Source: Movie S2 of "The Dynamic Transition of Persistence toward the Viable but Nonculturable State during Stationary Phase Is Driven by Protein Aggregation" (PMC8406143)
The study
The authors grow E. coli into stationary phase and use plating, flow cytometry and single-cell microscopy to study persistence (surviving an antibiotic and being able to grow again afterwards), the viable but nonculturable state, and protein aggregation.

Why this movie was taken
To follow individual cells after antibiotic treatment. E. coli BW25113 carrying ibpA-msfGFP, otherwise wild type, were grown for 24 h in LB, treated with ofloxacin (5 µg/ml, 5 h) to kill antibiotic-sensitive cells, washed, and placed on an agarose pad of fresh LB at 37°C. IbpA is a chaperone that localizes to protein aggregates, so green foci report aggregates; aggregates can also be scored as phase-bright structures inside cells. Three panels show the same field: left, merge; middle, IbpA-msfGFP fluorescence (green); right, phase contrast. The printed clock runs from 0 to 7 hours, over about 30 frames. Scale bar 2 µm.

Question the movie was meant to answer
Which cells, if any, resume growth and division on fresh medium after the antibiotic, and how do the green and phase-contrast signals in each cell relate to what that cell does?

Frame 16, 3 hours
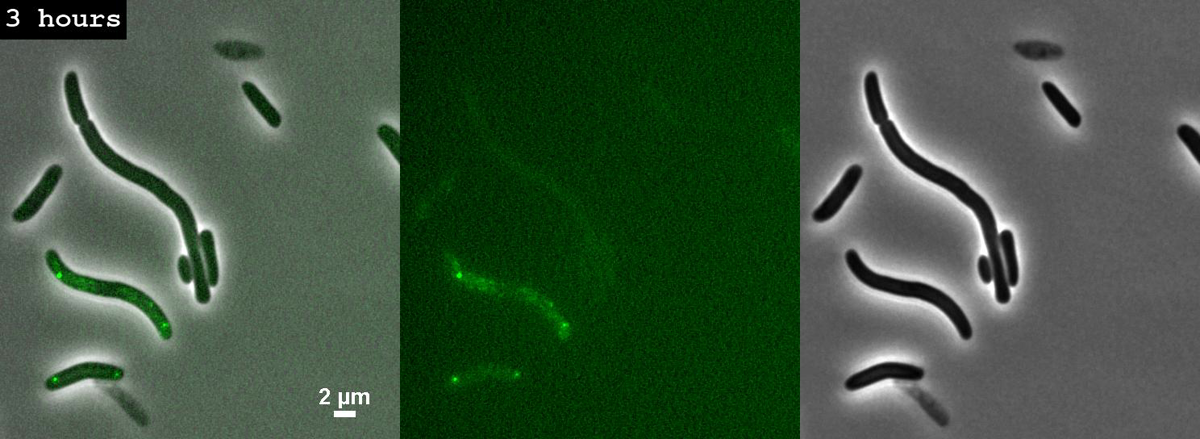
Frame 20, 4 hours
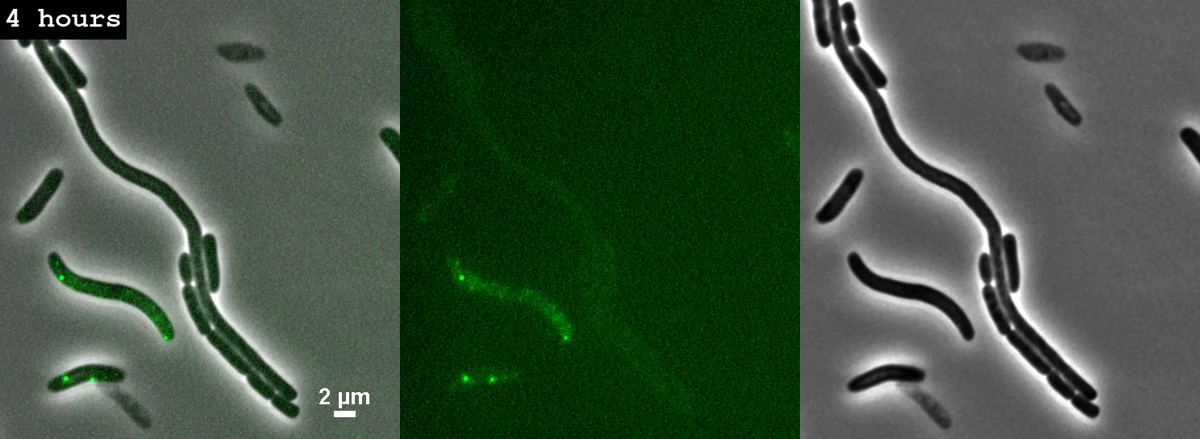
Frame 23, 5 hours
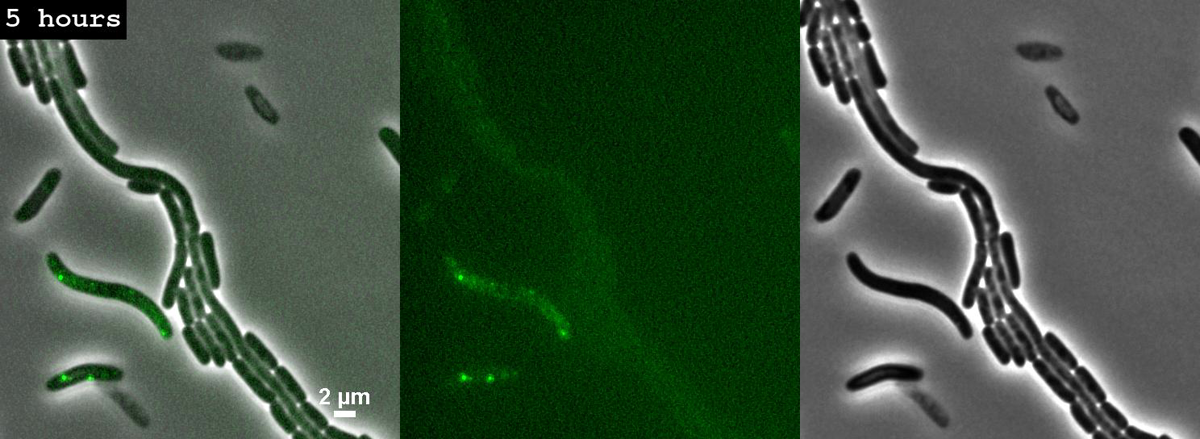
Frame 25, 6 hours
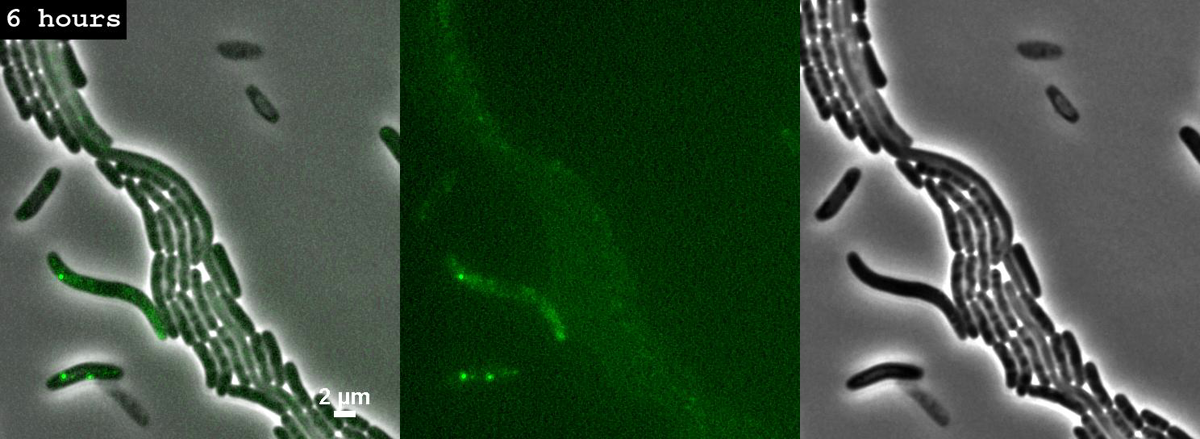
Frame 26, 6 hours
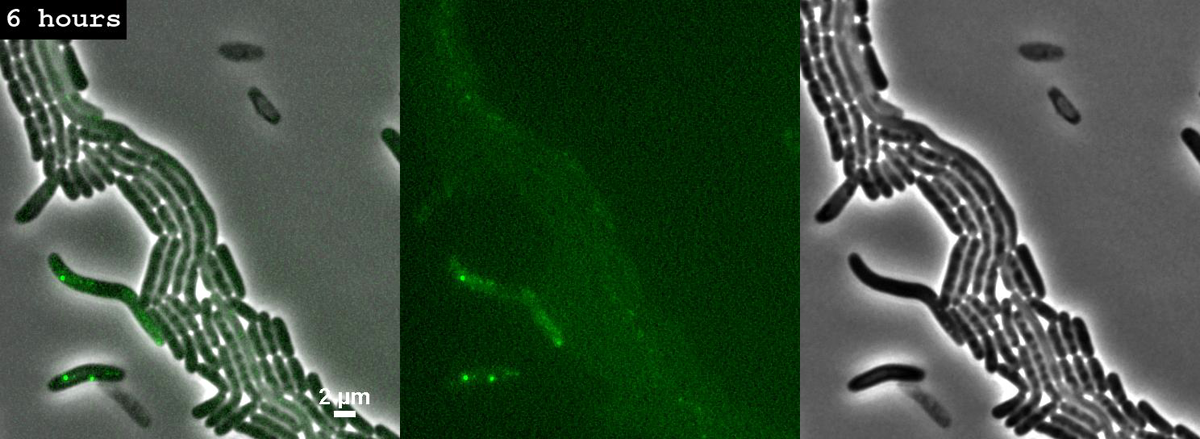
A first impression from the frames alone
The survivor sheds both old poles as non-growing cells and the lineage comes from what lies between. Seen: the first cell released from each end is about 5 µm long and does not visibly divide, whereas later cells multiply. The first-shed daughter can be followed for hours; the opposite one only until crowding. At 0 h this ancestor had a polar IbpA focus with a phase-bright spot. Inference: old poles may collect residual aggregate, old envelope or unrepaired DNA, so early terminal division could discard damage and leave a cleaner interior. The notes invoke DNA damage alone; a polar inheritance rule is a separate possibility. By position, the original focus lay at the end that gave the second shed cell, although no focus was visible there later. The interior also produced failing parts, so clearance would be incomplete.

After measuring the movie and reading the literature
Antibiotic survivor discards both ends as non-growing cells
In one E. coli cell that survived a DNA-damaging antibiotic, the first cell cut from each end of its long filament stopped growing while the middle founded the colony, a pattern already described for survivors of a related drug in 2023.

What cannot be tested comes first: the movie has one recovering filament and no marker for DNA, DNA breaks or SOS, so any cause is inferred.

The observation stands for that filament: 2 of 2 first-cut end cells arrested. The survivor grows from 2.3 to 16 µm without dividing, then cuts cells from its ends. The lower-right cell, released at 3.25 h, measures 5.0 µm at release and 5.2 µm at 7 h, with no division, while the interior fills the field. The upper-left cell, released at 3.5 h, never elongates or divides before crowding hides it at about frame 28. Its identity between frames 17 and 18 is inferred; the alternative candidate divides once and then stops.

Several measurements go against a strict pole rule. The second segment at the upper-left end splits once into small pieces that stay static. The second segment at the other end divides, with daughters not securely followed. Some interior cells turn pale and fail. 'Old poles' also overstates it: these are the two original ends, one of which must be newer (established knowledge).

The idea that ends are shed because they hold aggregate is poorly supported. The IbpA focus was toward one end only and had faded to near noise by 0.75-1 h, more than two hours before division; both ends gave arrested cells, and neither showed a focus near release. In Movie S3, without antibiotic, a cell with a stronger polar focus recovers and 0 of 2 first daughters arrest. That is one cell, older and much less filamented, so a weak control. Undetected old protein or envelope is not excluded.

The better explanation is partitioning of antibiotic damage. The source paper does not describe it: its text, movie legend and Figs 2, S1 and S3 concern starting aggregate intensity, scoring and regrowth. Fang and Allison (2023) describe this event in E. coli after norfloxacin, another quinolone: first divisions give non-growing cells from the parental poles, further pole-proximal cells often fail, and central sites then give healthy cells. It occurred in 42% of their persisters, and SOS was required. An earlier study using this ofloxacin dose and duration saw filamentation, SOS induction and multiple septations, with many daughters growing.

So the event is real and unreported in its source, but already known. Whether these end cells lack DNA or hold broken DNA cannot be told. What remains is one filament in which shedding happened without a visible aggregate to discard.

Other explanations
1. Residual aggregate or old-pole inheritance causes the arrest (about 8%). For: the ancestor had a focus toward one end; minicells eject polar IbpA aggregates in a minC mutant. Against: the focus was gone more than two hours before division; the cell from the focus-free end arrested too; no focus resolved in either shed cell; the Movie S3 cell with a stronger polar focus sheds nothing (n = 1). Limit: IbpA leaving does not prove all damaged protein or old envelope left.

2. End cells lack a chromosome because divisions fall near filament ends while DNA sits centrally. A sub-form of the leading explanation; I give it about even odds and it cannot be separated here. Phase texture overlaps with other edge cells and is not a DNA assay.

3. Random arrest among damaged segments, both ends hit by chance (about 10%). For: n = 1 filament, failing interior cells, second end segments with mixed fates. Against: the same order is reported in a published series.

4. Tracking or imaging artefact (about 2%). The lower-right cell is unambiguous for 4 h; the upper-left one has one inferred link.

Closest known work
NEAREST, opened: PMC10090945 (Fang and Allison 2023). Same event: E. coli norfloxacin persisters filament, first divisions give non-growing cells from the parental poles, further pole-proximal cells often fail, central cells are healthy; needs SOS. Differs: norfloxacin rather than ofloxacin, no IbpA tag in the passages read. It appeared after this movie. What is left as new: only the IbpA record in one filament.

PMC6414640 (2019, opened): same 5 µg/ml, 5 h ofloxacin; persisters filament, induce SOS, septate at several sites; many daughters replicate. No pole rule in the passages read.

PMC6147132 (2018, opened): minicells eject polar IbpA aggregates in a minC mutant under streptomycin. Similar aggregate-discard idea, but there the aggregate is visible in the minicell.

Raghunathan et al. 2020, PMC7927188 (tried, not in the open collection; known only through its citation in PMC10090945): uneven partitioning after DNA damage in non-persisters.

PMC11077951 (2024, not opened, abstract): chromosome copy number and fluoroquinolone persisters.

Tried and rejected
Aggregate carry-over into the shed cells: no focus above noise, with the frame 1-3 focus as positive control. Phase texture as a sign of missing nucleoids: overlaps with other edge cells, and one comparison profile was misplaced (zero length), so not used. Daughters of the lower-right second segment: identity not secure after frame 20. Which original pole was older: unknown, so 'both old poles' should read 'both original ends'. Other movies as replicates: no antibiotic; Movie S3 used only as an untreated contrast.

